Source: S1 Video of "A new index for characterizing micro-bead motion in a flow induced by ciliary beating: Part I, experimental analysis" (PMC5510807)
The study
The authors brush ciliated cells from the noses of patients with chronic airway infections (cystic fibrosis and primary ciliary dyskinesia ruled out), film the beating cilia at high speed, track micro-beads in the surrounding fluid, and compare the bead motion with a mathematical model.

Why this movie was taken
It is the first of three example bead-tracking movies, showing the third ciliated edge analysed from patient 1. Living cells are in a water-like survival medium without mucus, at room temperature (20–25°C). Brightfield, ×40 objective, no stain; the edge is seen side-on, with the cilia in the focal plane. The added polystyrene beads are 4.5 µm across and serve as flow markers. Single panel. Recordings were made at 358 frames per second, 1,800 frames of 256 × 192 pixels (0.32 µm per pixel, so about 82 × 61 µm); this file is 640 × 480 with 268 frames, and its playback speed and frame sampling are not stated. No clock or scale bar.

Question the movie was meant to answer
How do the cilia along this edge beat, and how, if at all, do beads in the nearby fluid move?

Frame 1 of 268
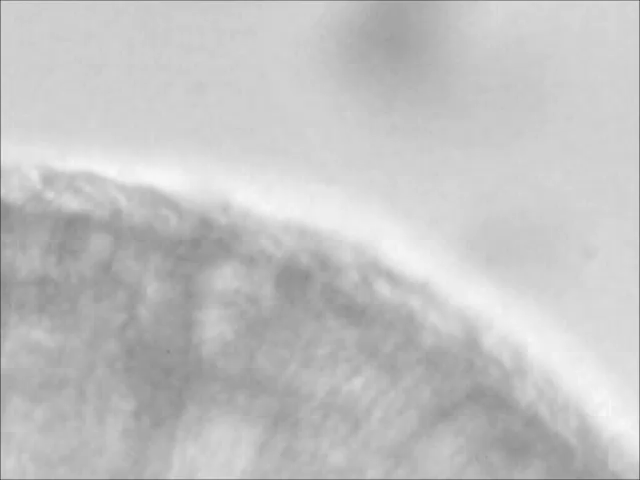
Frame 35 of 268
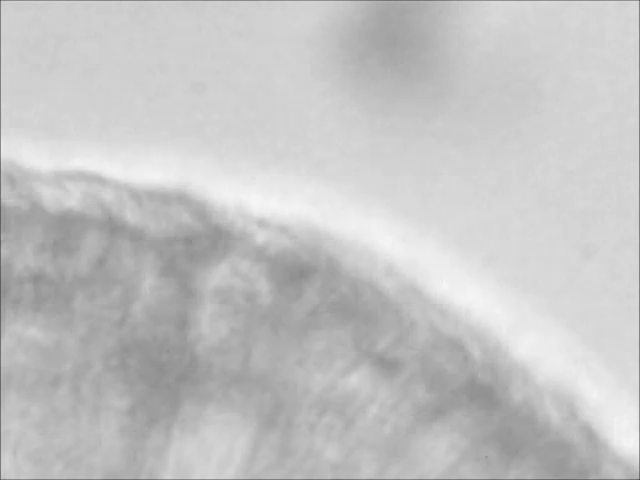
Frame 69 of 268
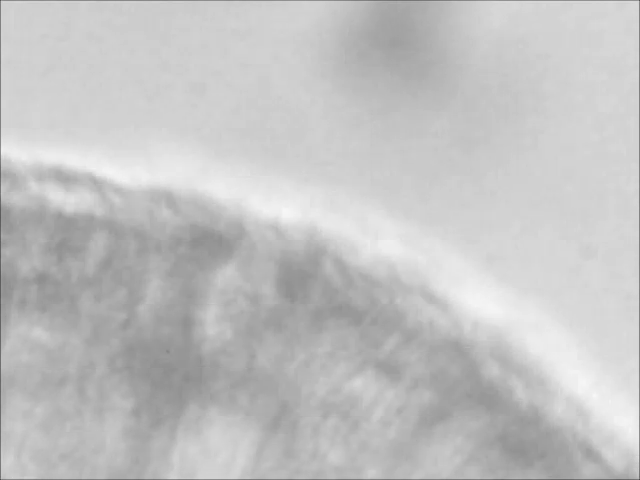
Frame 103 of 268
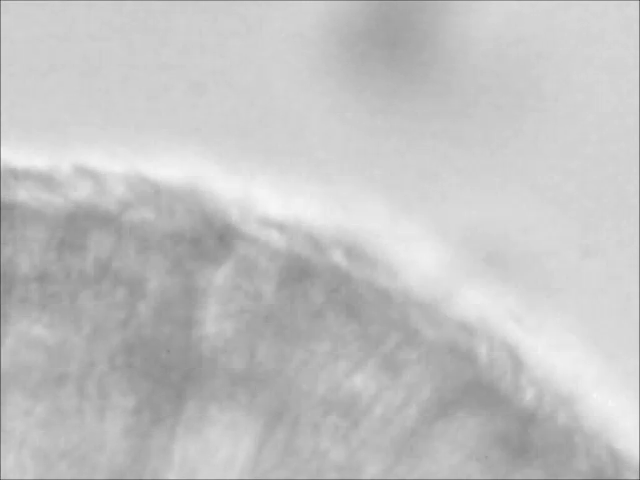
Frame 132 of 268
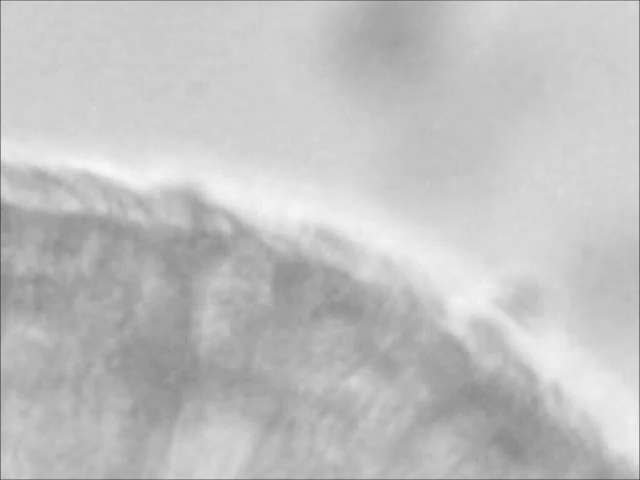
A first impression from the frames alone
The two-frame beat rhythm does not fit the stated recording length. Carpet and tissue return about every second movie frame. The stated recording, 1,800 frames at 358 per second, lasts about 5.0 s. If these 268 frames were evenly spaced within it, each would cover at most about 19 ms. A period of about two frames would then mean a beat of about 26 Hz or more. Undersampling cannot rescue this, because aliasing makes a fast beat look slower, never the reverse. Human nasal cilia at room temperature usually beat well below that, roughly 5 to 10 Hz. Near-tip steps of 6 µm would also become about 320 µm/s. Either the file comes from a longer or slower recording than described, its frames are unevenly sampled, or this carpet is unusually fast. Every speed and frequency read from the file depends on which is true.

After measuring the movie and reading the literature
Cilia rhythm fits once true timing is used
The cilia repeat about every 2.2 movie frames, which looks far too fast only if the file is assumed to last 5 seconds; if it plays in real time at about 30 frames per second (about 9 seconds), the beat is the 13.5 per second that the paper lists for this edge.

What could not be done comes first: the file's time stamps were unavailable, so its clock is inferred.

The first reader saw nasal cilia returning about every second frame and argued that this cannot fit a five-second recording. The rhythm is real. Across 101 carpet segments of this one edge the beat peaks at 0.455 cycles per frame, a period of 2.2 frames [13], and images two frames apart match better than neighbours [1]. It is similar in three of three thirds of the file [13], with no duplicated frames [6], drift or jump [13].

The logic is sound too: undersampling cannot make a slow beat look faster. What fails is the premise that 268 frames span five seconds. The other two movies both have 151 frames [3, 4], as 1,800 frames at 358 per second give when exported at 30 per second. At that rate S3 cilia beat at 6.3–6.5 Hz in two of three regions (table 6.7). S2 is mixed: two of four regions lie near 12–13 Hz (table 11.5), the others at 7 and 14.6 [5, 14].

The same clock gives S1 13.5–13.7 Hz. The paper lists 13.5 Hz for patient 1's third row, and the legend names the third edge [5, 9]. Bead motion is a separate check. Against that edge's flow profile, the final bead implies 33 or 27 frames per second, depending on where the carpet surface is placed [19]. Six of six clearer particle tracks imply 21–39, none near the 53 that five seconds would need. Three of fourteen tracks, all faint, disagree (57–207) [27]; they may be out of focus, which I did not test, and the contrast cut was made afterwards. At 53 per second the final bead would average 247 µm/s with one step of 345; the paper's maximum is 253.8, so this comparison alone does not decide [9, 19].

Nor is 13.5 Hz unusual: healthy brushings at 22–24°C averaged 12.0 ± 3.3 Hz elsewhere [21], although that study dropped readings below 7 Hz.

So for this edge the beat and flow are ordinary and already tabulated. One of the reader's options is probably right: S1 comes from a longer or slower recording than described, about nine seconds. That means about 3,200 source frames at 358 per second, or 1,800 at about 200; the cause is untested. Because the table's frequency and flow both fit the 30-per-second clock, I infer that its numbers for this edge are unaffected.

The beat lies near the sampling limit, so video alone cannot exclude a folded 16 Hz beat; the authors' full-rate value argues against it [2, 5]. For the same reason this file is a poor source for wave direction or stroke shape.

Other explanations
A. 268 frames evenly spread over 5.03 s (53/s), beat about 24 Hz. For: literal Methods; 3 of 14 faint tracks. Against: Table 1 frequency; final bead and 6 of 6 clearer tracks; lengths of S2 and S3 [5, 19, 27]. At 53/s the final bead would average 247 µm/s with one step of 345, against a maximum of 253.8 over the paper's 195 beads [9, 19]; this last comparison is weak, since the mean stays just under the maximum and the published figures are probably per-bead averages. About 3%.
B. Uneven sampling or a join of two recordings. For: extra length. Against: no duplicates, drift or jump, and a similar rhythm in 3 of 3 thirds [6, 13]. A clean join is not excluded. About 4%.
C. Aliased beat, about 16.4 Hz at 30/s, or 13.5 Hz seen on the folded branch at about 24.7/s. For: the peaks lie near Nyquist, so the video alone cannot separate the two; 24.7 is only just below the lower bead interval (25.2), and some tracks imply 21–25 [19, 27]. Against: the authors' full-rate value of 13.5 Hz [2, 5]; outer-edge bead estimates; S2/S3 lengths. About 3%.
D. S1 recorded at about 200/s for 1,800 frames. A variant of the main explanation with the same beat and speeds; untestable here.

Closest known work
Nearest: PMC5510807 (source, opened): same edge, 13.5 Hz and fast near-cilia beads; what is left is only that S1 is longer than the stated 5.03 s, a description mismatch rather than biology. PMC8305583 (passages opened): healthy nasal brushings at 22–24°C, 11.99 ± 3.34 Hz at 0 h, so 13.5 Hz is within one SD; it excluded readings below 7 Hz, which raises its mean. PMC4518617 (abstract opened): same group, 350 frames/s, bead flow 1–150 µm/s, added beads raised beat frequency; no file timing. PMC5510810 (companion, passages opened): parabolic flow model, typical 10 Hz. PMC3607980 (search result only).

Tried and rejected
Duplicate, splice and drift searches: nothing found [6, 13]; no planted positive control was run, so a subtle join could be missed. Other patient 1 rows for the bead check: row-dependent [19]. Automatic linking of other S1 particles: 14 tracks, 11 consistent with a clock below 46/s, 3 faint ones not [27]; the slow ones may lie out of the focal plane or be background-subtraction ghosts, which was not tested. S3's strongest peak (0.344 c/f) also appears in empty fluid and tissue; I treated it as vibration, which is an inference [14]. Choosing S2 or S3 regions freely would imply 19–48 frames/s, so their beat match alone is weak; their length is the firmer evidence [27].

